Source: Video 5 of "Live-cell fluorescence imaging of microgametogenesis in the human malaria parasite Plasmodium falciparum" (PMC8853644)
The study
The authors develop a live imaging method, using a widefield microscope and commercial dyes, to follow male gametocytes of P. falciparum (strain NF54, grown in human red blood cells) as they turn into male gametes, and use it to test inhibitors.

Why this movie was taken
It is an additional example of the early stage; no inhibitor is mentioned. Gametocytes were activated by adding them to xanthurenic-acid medium at room temperature. Magenta is SiR-tubulin (microtubules), green is WGA-488 (host red blood cell membrane; neighbouring red cells are also labelled), blue is Vybrant DyeCycle Violet (DNA). The main view is a 3D sectioned rendering in a white box with X, Y, Z axes; the inset marked MIP is the maximum intensity projection of the same data. Stacks have 0.2 µm steps and were deconvolved. Early stages were filmed within 0–10 min of activation, in short fluorescence series alternating with brightfield, so time gaps are possible. No clock or scale bar is visible in the supplied frames; exact times are unknown.

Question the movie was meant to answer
How do the parasite's microtubules and DNA, and the host red cell membrane, behave in the minutes after activation?

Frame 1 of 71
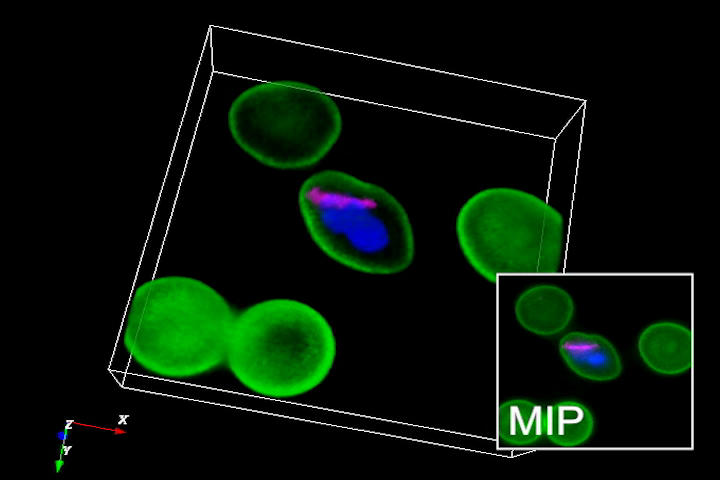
A male gametocyte of *P. falciparum* sits inside its host red cell, preparing to become up to eight flagellated gametes. In known biology, xanthurenic acid and a temperature drop, cues of the mosquito midgut, trigger cGMP and calcium signalling. The parasite then rounds up, copies its genome three times within minutes, builds spindles inside the nucleus and axonemes in the cytoplasm, and breaks out of its vacuole and host cell. The movie asks how microtubules, DNA and host membrane are coordinated early in this programme.

Here the host cell is still closed: WGA traces an unbroken outline around the parasite, so egress has not begun. That outline is elongated and tapered, unlike the rounder neighbouring red cells, which lack DNA and tubulin signal and so look uninfected; the parasite probably still holds its host out of shape and has not fully rounded up. The DNA forms one continuous, slightly lobed mass, with no separated nuclei, though shape alone cannot give its ploidy. SiR-tubulin marks a single bar along one side of the DNA, partly overlapping it and reaching past it at one end. This bar could be an early spindle, nascent axonemes, or remaining gametocyte microtubules; its later behaviour should help tell them apart.

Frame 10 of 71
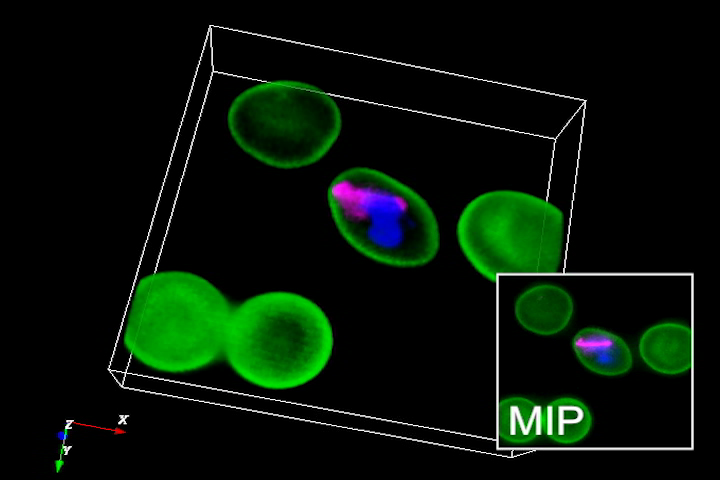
The parasite is probably adding microtubules along its original tubulin bar while its nucleus stays in one piece. SiR-tubulin, which fluoresces mainly when bound to polymerised tubulin, roughly doubles in total signal, with most of the rise early in the interval. In that same early step the projected bar becomes about a fifth longer, then holds its length and stays straight. In the 3D view it broadens into a wedge that is thickest at the end nearest the host membrane and overlaps one side of the DNA. New polymer would explain this, but continued dye uptake or a turn of the bundle in depth could contribute, since the whole infected cell also drifts and tilts while its neighbours hardly move. The bar's identity remains open.

The DNA now narrows to a waist between two lobes. They remain joined, so this is reshaping or a new viewing angle, not evidence of division.

The host's dented outline has smoothed into a clean oval, perhaps as the parasite inside changes shape. WGA remains continuous, so egress has not begun, and the oval shows rounding is incomplete.

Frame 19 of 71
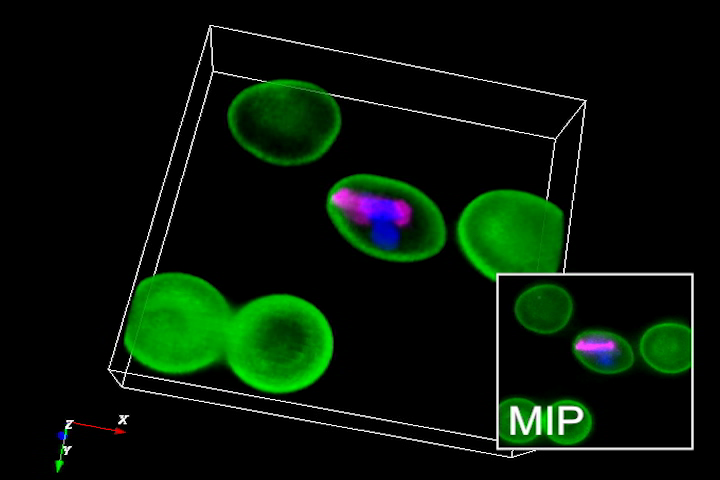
The parasite now has polymerised tubulin on both sides of the upper DNA lobe. SiR-tubulin was only a thin edge on the side away from the host membrane, and it thickens there into a blunt cap, while the wedge on the membrane side evens out into a broader band. New polymer around the nucleus could do this, but so could the bundle turning in depth, because the projection still shows one straight bar of nearly the same length. A bar crossing the DNA could be a spindle. Its other end reaches past the DNA to the cell edge, but this does not argue against one: the dye marks DNA rather than the nuclear envelope, and in activated *P. falciparum* males short axonemes sit just outside each spindle end (PMC8789139). Older gametocyte microtubules are less likely, since in that study the males had lost them by 1–2 min.

The DNA stays a single mass, with the second lobe still attached, so no chromosome separation is visible.

The host cell shifts against its neighbour and then away again, probably passive drift. Its WGA outline stays closed and oval, so neither egress nor full rounding has occurred.

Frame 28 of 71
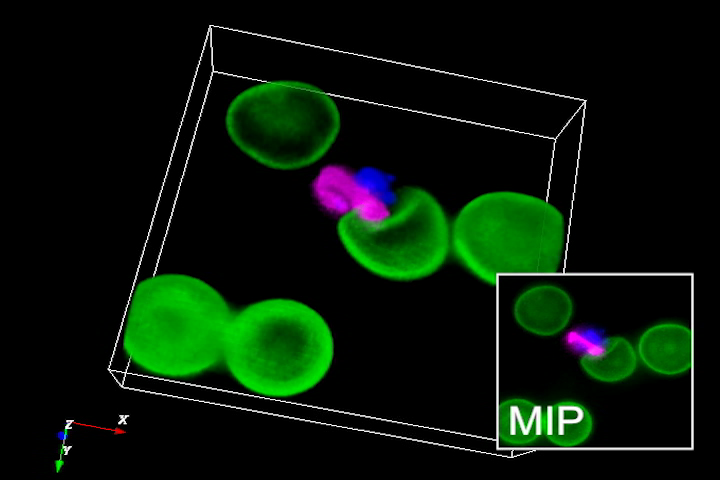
The gametocyte now leaves its host cell, having already built a two-ended microtubule array inside it. While the WGA outline is still closed, the infected cell becomes nearly circular, consistent with rounding up, and the bar swings by about 60° and now carries broad caps set across both ends. Turning end-on could contribute to both. In other work, *P. falciparum* males have short axonemes arranged at right angles outside each end of the first spindle (PMC8789139), so a spindle with nascent axonemes fits best, although this dye cannot separate the two.

The WGA outline then opens on one side, with the tubulin mass protruding through the gap, and soon the DNA and most of the microtubules lie outside. The host membrane remains as one indented cup, so it opened locally rather than fragmenting. In known gametocyte egress, the vacuole membrane breaks first and secreted perforin-like protein PPLP2 is needed to lyse the red cell (PMC7522308). Neither step is labelled here. The parasite's own surface is unstained, so its body may still fill the notch.

SiR-tubulin jumps by more than half as the host opens, which may be new polymer, a new orientation or easier dye entry. The DNA becomes ragged but stays one mass.

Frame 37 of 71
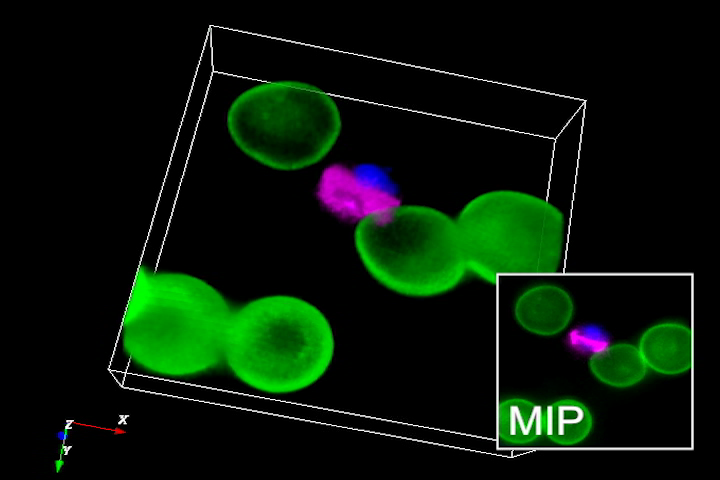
The gametocyte is separating from its spent host cell, whose membrane recoils into a smooth shape. The notch in the WGA outline shallows early, then flattens until the ghost is again an oval that looks closed, while it slides away from the parasite and comes to touch a neighbouring red cell. The parasite's unstained body probably held that notch, and the elastic spectrin skeleton rebounded as it withdrew. The notch was therefore perhaps more an indentation than the exit hole itself; the hole may have resealed or lie out of view. One faint tubulin tip still overlaps the ghost, so the two may remain attached or simply overlap in depth.

SiR-tubulin becomes broader and more uneven around its dim centre, consistent with axonemes lengthening and curving in the cytoplasm. The projection, however, keeps a straight bar with flared ends beside the DNA, so a spindle with axonemes growing from its poles would fit both views. The DNA remains one mass, with no visible segregation.

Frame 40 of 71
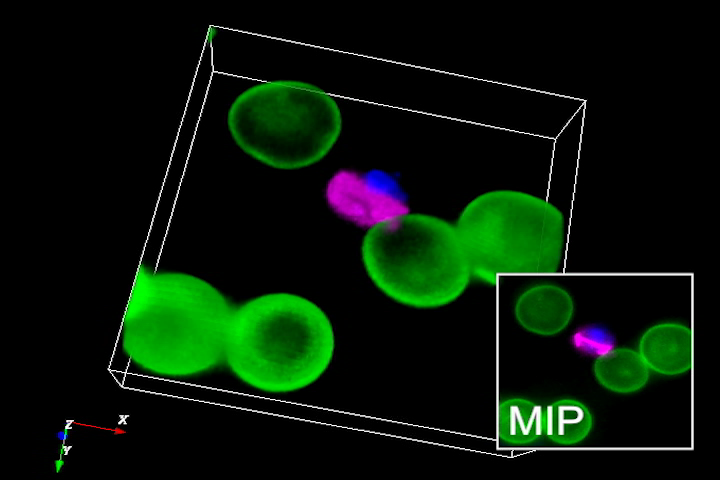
The gametocyte and its empty host ghost now travel together, which suggests they are still physically joined. Both shift by a similar distance in the same direction while the surrounding red cells stay almost still, and the same faint SiR-tubulin tip keeps overlapping the ghost's rim. A chance overlap in depth would not explain this shared movement, although local flow could carry both. The parasite may be held by adhesion or by a part of its unstained body still caught at the exit site, so my earlier "separating" was too strong: most of the parasite is out, but release looks incomplete. The WGA-labelled ghost also becomes slightly rounder, in keeping with continued elastic recoil, and no hole is visible.

Inside the parasite little changes. The dim centre of the tubulin mass is less distinct, perhaps because microtubules are filling in or because the cell has tilted. The projection still shows a straight bar beside undivided DNA, so spindle and axonemes cannot yet be separated.

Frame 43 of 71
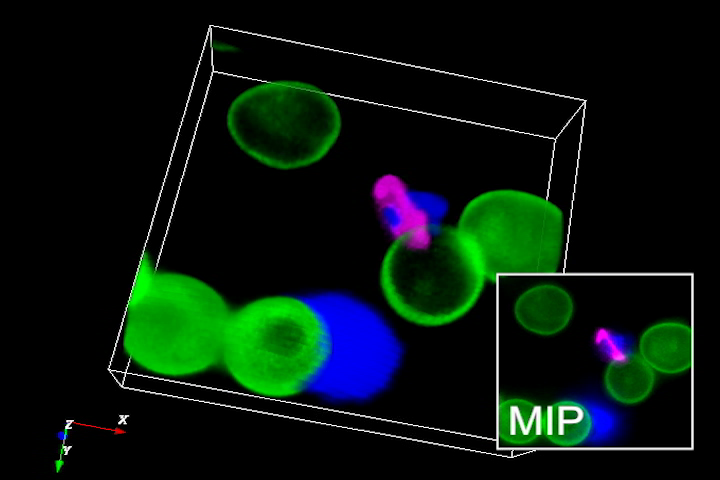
The parasite has turned while still tethered to its ghost, showing that its microtubules lie across or around the nucleus rather than simply beside it. The SiR-tubulin mass swings to a new angle and looks much narrower and somewhat dimmer. A broad array now seen edge-on explains this more simply than rapid depolymerisation, though the abrupt change leaves room for a time gap. DNA appears on both flanks of the bar, with a small patch filling a gap in the tubulin. The dim centre I noted earlier showed no such extra DNA signal, so it need not be the same gap; a space between curved bundles could explain it. In the projection, the bar crosses the DNA and has bright, swollen ends, strengthening the case for a spindle with axonemes starting at its poles. The two DNA patches need not be separate nuclei, since tubulin may hide their connection.

One tubulin end overlaps the ghost more extensively as both shift, supporting continued attachment. The WGA outline becomes nearly circular, through further recoil or tilting.

The large, blurred DNA-dye signal beside a distant red cell lacks tubulin and probably drifted in; it is not parasite DNA being released.

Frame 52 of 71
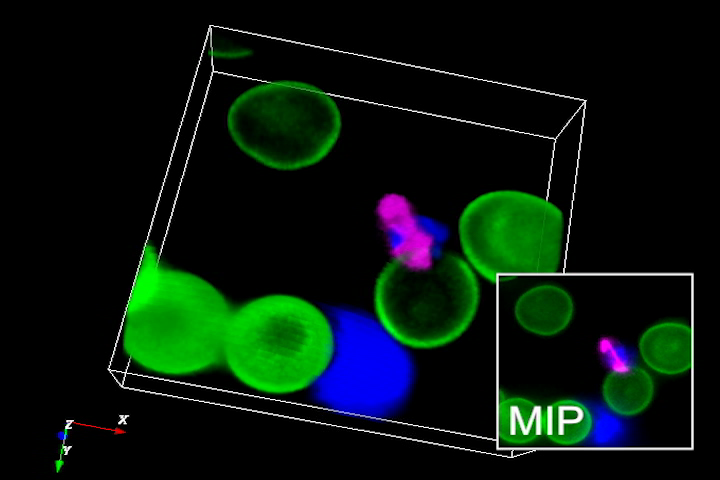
The gametocyte stays tethered to its ghost, and the tether now looks stronger than a casual contact. The ghost peels away from the red cell it was touching, opening a clear gap, yet keeps the parasite at nearly the same place on its rim as both drift while most neighbours stay put. Adhesion or a trapped part of the unstained parasite body could hold them. The WGA outline remains round, so recoil seems largely finished.

Inside the parasite, the microtubule array holds its layout. SiR-tubulin thickens modestly, mostly early and toward the ghost, which could be new axonemal polymer or a slight roll of the cell. The projection keeps a narrow bar with two bright ends through these small turns, supporting a spindle with axonemes at its poles without proving it. DNA still flanks the bar, and its visible patches shift and change size without moving steadily toward either end. This does not argue against a spindle: in *P. berghei* males, kinetochores form a bridge across one side of the nucleus and split within it, while the nucleus itself stays undivided through three rounds of replication (PMC7340582). A whole-DNA dye could easily miss that.

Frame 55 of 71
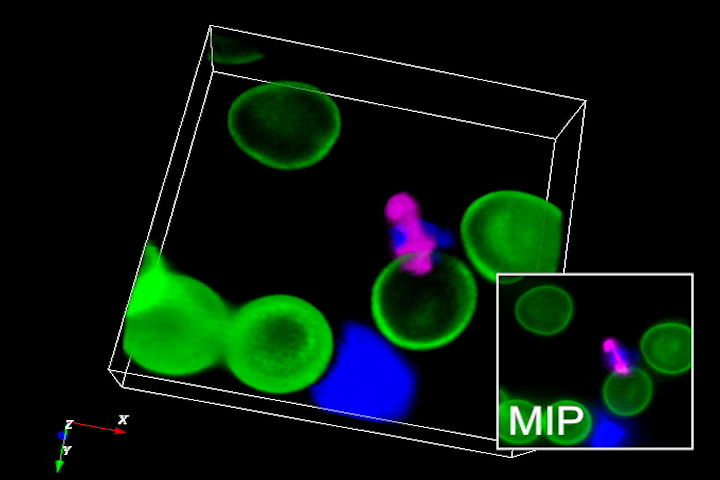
The gametocyte swings slightly around its tethered end, so one pole of its microtubule array seems to act as a hinge at the ghost. The far SiR-tubulin end moves sideways by about an eighth of the array's length while the near end shifts about half as far, and the pair remains together. The near end still overlaps the ghost to about the same extent, with the WGA-labelled rim visible across it. The parasite lying over or under the ghost explains this better than re-entry, but a part of the parasite still caught at the exit site would also fit.

The array itself shows no clear growth. A rounder far end and slimmer middle could simply reflect the turn, and the projection keeps a straight bar with bright ends. DNA still spreads to both sides of its middle rather than gathering at its ends, so no segregation is visible.

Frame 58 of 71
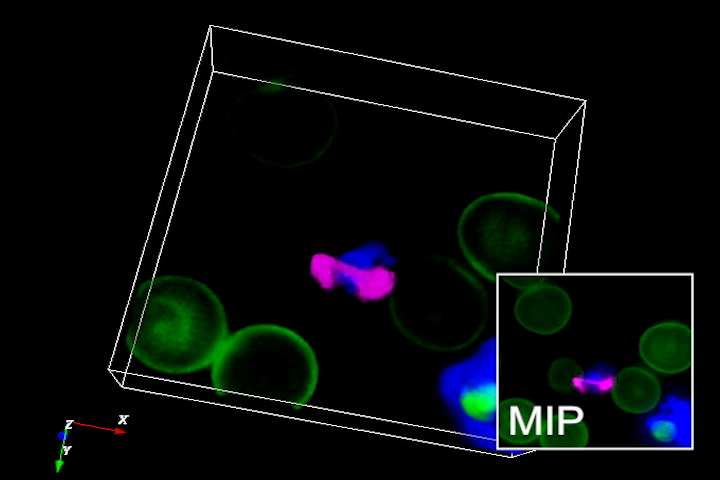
The gametocyte's microtubule array now looks like a clean dumbbell, which strengthens the case for a spindle crossing the nucleus with axonemes growing from both poles. The whole array has swung by about 60°, and both SiR-tubulin ends bend toward the same flank. The bridge across the DNA is slimmer than before, while the ends are no wider and end-to-end length hardly changes, so the sharper shape comes from the middle rather than from visible growth. A new viewing angle could do this; loss of microtubules beside the spindle would also fit. DNA still spans the middle, mostly on one flank, with no shift toward the poles.

One tubulin end has withdrawn from over the ghost and now meets only its edge, so the earlier overlap was probably tilt rather than a deeply trapped part. The contacted cell is still most likely the ghost: it lies in nearly the same place, has a similar size and faint central spot, and keeps its WGA brightness relative to its nearest neighbour. A second, smaller and much fainter WGA-labelled ring has appeared at the opposite end of the parasite and probably drifted in, since several cells have moved, suggesting a time gap. Dimmer WGA across neighbouring cells is probably display scaling, because a very bright object has entered, not membrane loss.

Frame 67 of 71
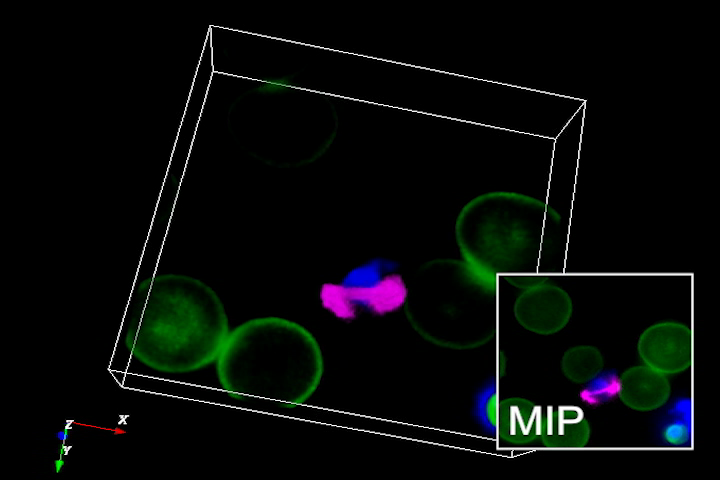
The gametocyte keeps its two-ended microtubule array while the whole cell rolls, so the dumbbell is probably a real arrangement rather than one viewing angle. SiR-tubulin still shows two broad, bent ends joined by a slim bridge, with no gain in length and only a slight rise in signal. In the projection one end splits into a hook, with a short arm turning back from the pole, as an axoneme growing from there would look. This fits a spindle with axonemes curving from its poles, though the view cannot exclude a bundle lying against the nucleus. DNA stays mainly on one flank of the bridge, and the small patch on the other flank shrinks as the array turns, probably hidden by tubulin. No DNA gathers at the poles, so segregation is still not visible.

One tubulin end stays against its probable ghost. Both shift the same way by a similar distance as the ghost drifts into a neighbour, which itself stays put, so the two are probably still attached, although local flow could carry both. The smaller, fainter WGA-labelled ring moves separately, from the opposite end to the DNA side, as an unrelated cell or fragment would.

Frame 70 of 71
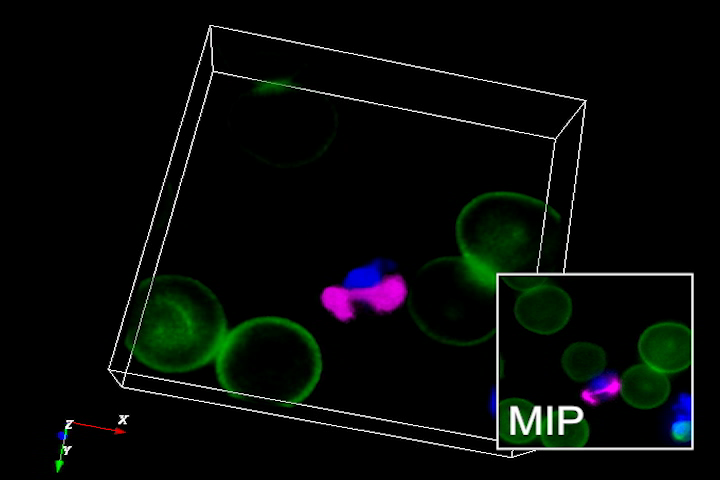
The gametocyte ends the movie outside its host but still early in gamete formation, with one DNA mass and a two-ended microtubule array. The array barely changes. Both SiR-tubulin ends still bend toward the same flank, and the notch between them is slightly clearer, which a small roll explains as well as new polymer does. In the projection, a slim bar crosses between bright, hooked ends with DNA on both flanks, still best read as a spindle with axonemes curving from its poles. The DNA stays centred along the bar, so no segregation is visible, and no free flagellum has emerged. In known microgametogenesis, more genome copying and spindle rounds precede exflagellation, and the nucleus stays undivided until then, so a single DNA mass is expected at this stage.

The tubulin end and its probable ghost now barely touch as the ghost shifts slightly, so the parasite may be held only loosely. The smaller, fainter WGA-labelled ring stays close to the DNA side and is probably a passing cell or fragment.

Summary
A male *P. falciparum* gametocyte must turn one cell into up to eight flagellated gametes. In known biology, mosquito-midgut cues trigger rounding, genome copying, spindle and axoneme assembly, and escape from the host cell. Only frame numbers are available here, in a series started within 0–10 min of activation.

In frame 1 the parasite lies in a closed, elongated host cell, with one DNA mass and a single tubulin bar. By frame 19 SiR-tubulin has roughly doubled and the host outline is oval. By frame 22 the host is nearly circular but still closed, and the bar already has broad caps at both ends. The host then opens on one side (frame 25), and by frame 28 the DNA and most microtubules lie outside an indented membrane. That membrane rounds up by frame 43, and the parasite stays against it, more loosely by the end. The two-ended array persists with a slimmer middle and bent ends (frames 58–70), probably a spindle with axonemes curving from its poles. The DNA never visibly segregates, and no flagellum emerges.

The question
The movie answers partly. The host membrane result is clearest: WGA stays continuous until the parasite leaves, opens at one place, then persists as one round ghost instead of fragmenting (frames 22, 25, 28, 43). Microtubules form a bar about two thirds as long as a neighbouring red cell is wide, and gain capped ends before egress (frames 1, 19, 22). Their signal peaks as the host opens and then falls by about a third, without clear further growth (frames 25, 55, 70). Rotation, dye entry and saturated display leave the true polymer amount uncertain, and spindle cannot be separated from axonemes. DNA changes shape but stays one mass. This says little about mitosis, because *Plasmodium* males copy their genome inside one undivided nucleus (PMC7340582), and replication was not measured. Missing clock times and probable gaps before frames 43 and 58 prevent firm timing.

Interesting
The emptied host cell regains a smooth, round outline (frames 28–43). In *P. berghei* the emptied membrane usually breaks into vesicles soon after exit (PMC5824807), which is not seen here. Elastic spectrin recoil could round it, with or without resealing. I am confident of the rounding, not of resealing; the hole may be out of view. Fluorescent dextran added before or after egress would test whether the ghost is open.

The parasite stays against its ghost after egress, moving with it (frames 37–55) and probably again in frames 61–64. Adhesion or a trapped part of the parasite could hold it and delay its release. I am moderately sure of attachment, since flow could move both. A parasite-surface label and gentle flow would test it.

The capped bar appears before the host opens (frame 22) and then keeps nearly the same projected length to the end. Spindle length may be limited by the nucleus while axonemes start from shared polar organising centres. In a companion movie of this study long axonemes fan out while the parasite is still enclosed, so egress and axoneme elongation may not be locked in order. I am moderately sure of the layout, less of its identity. Kinetochore and basal-body markers with expansion microscopy could separate the structures; length should be measured in three dimensions.

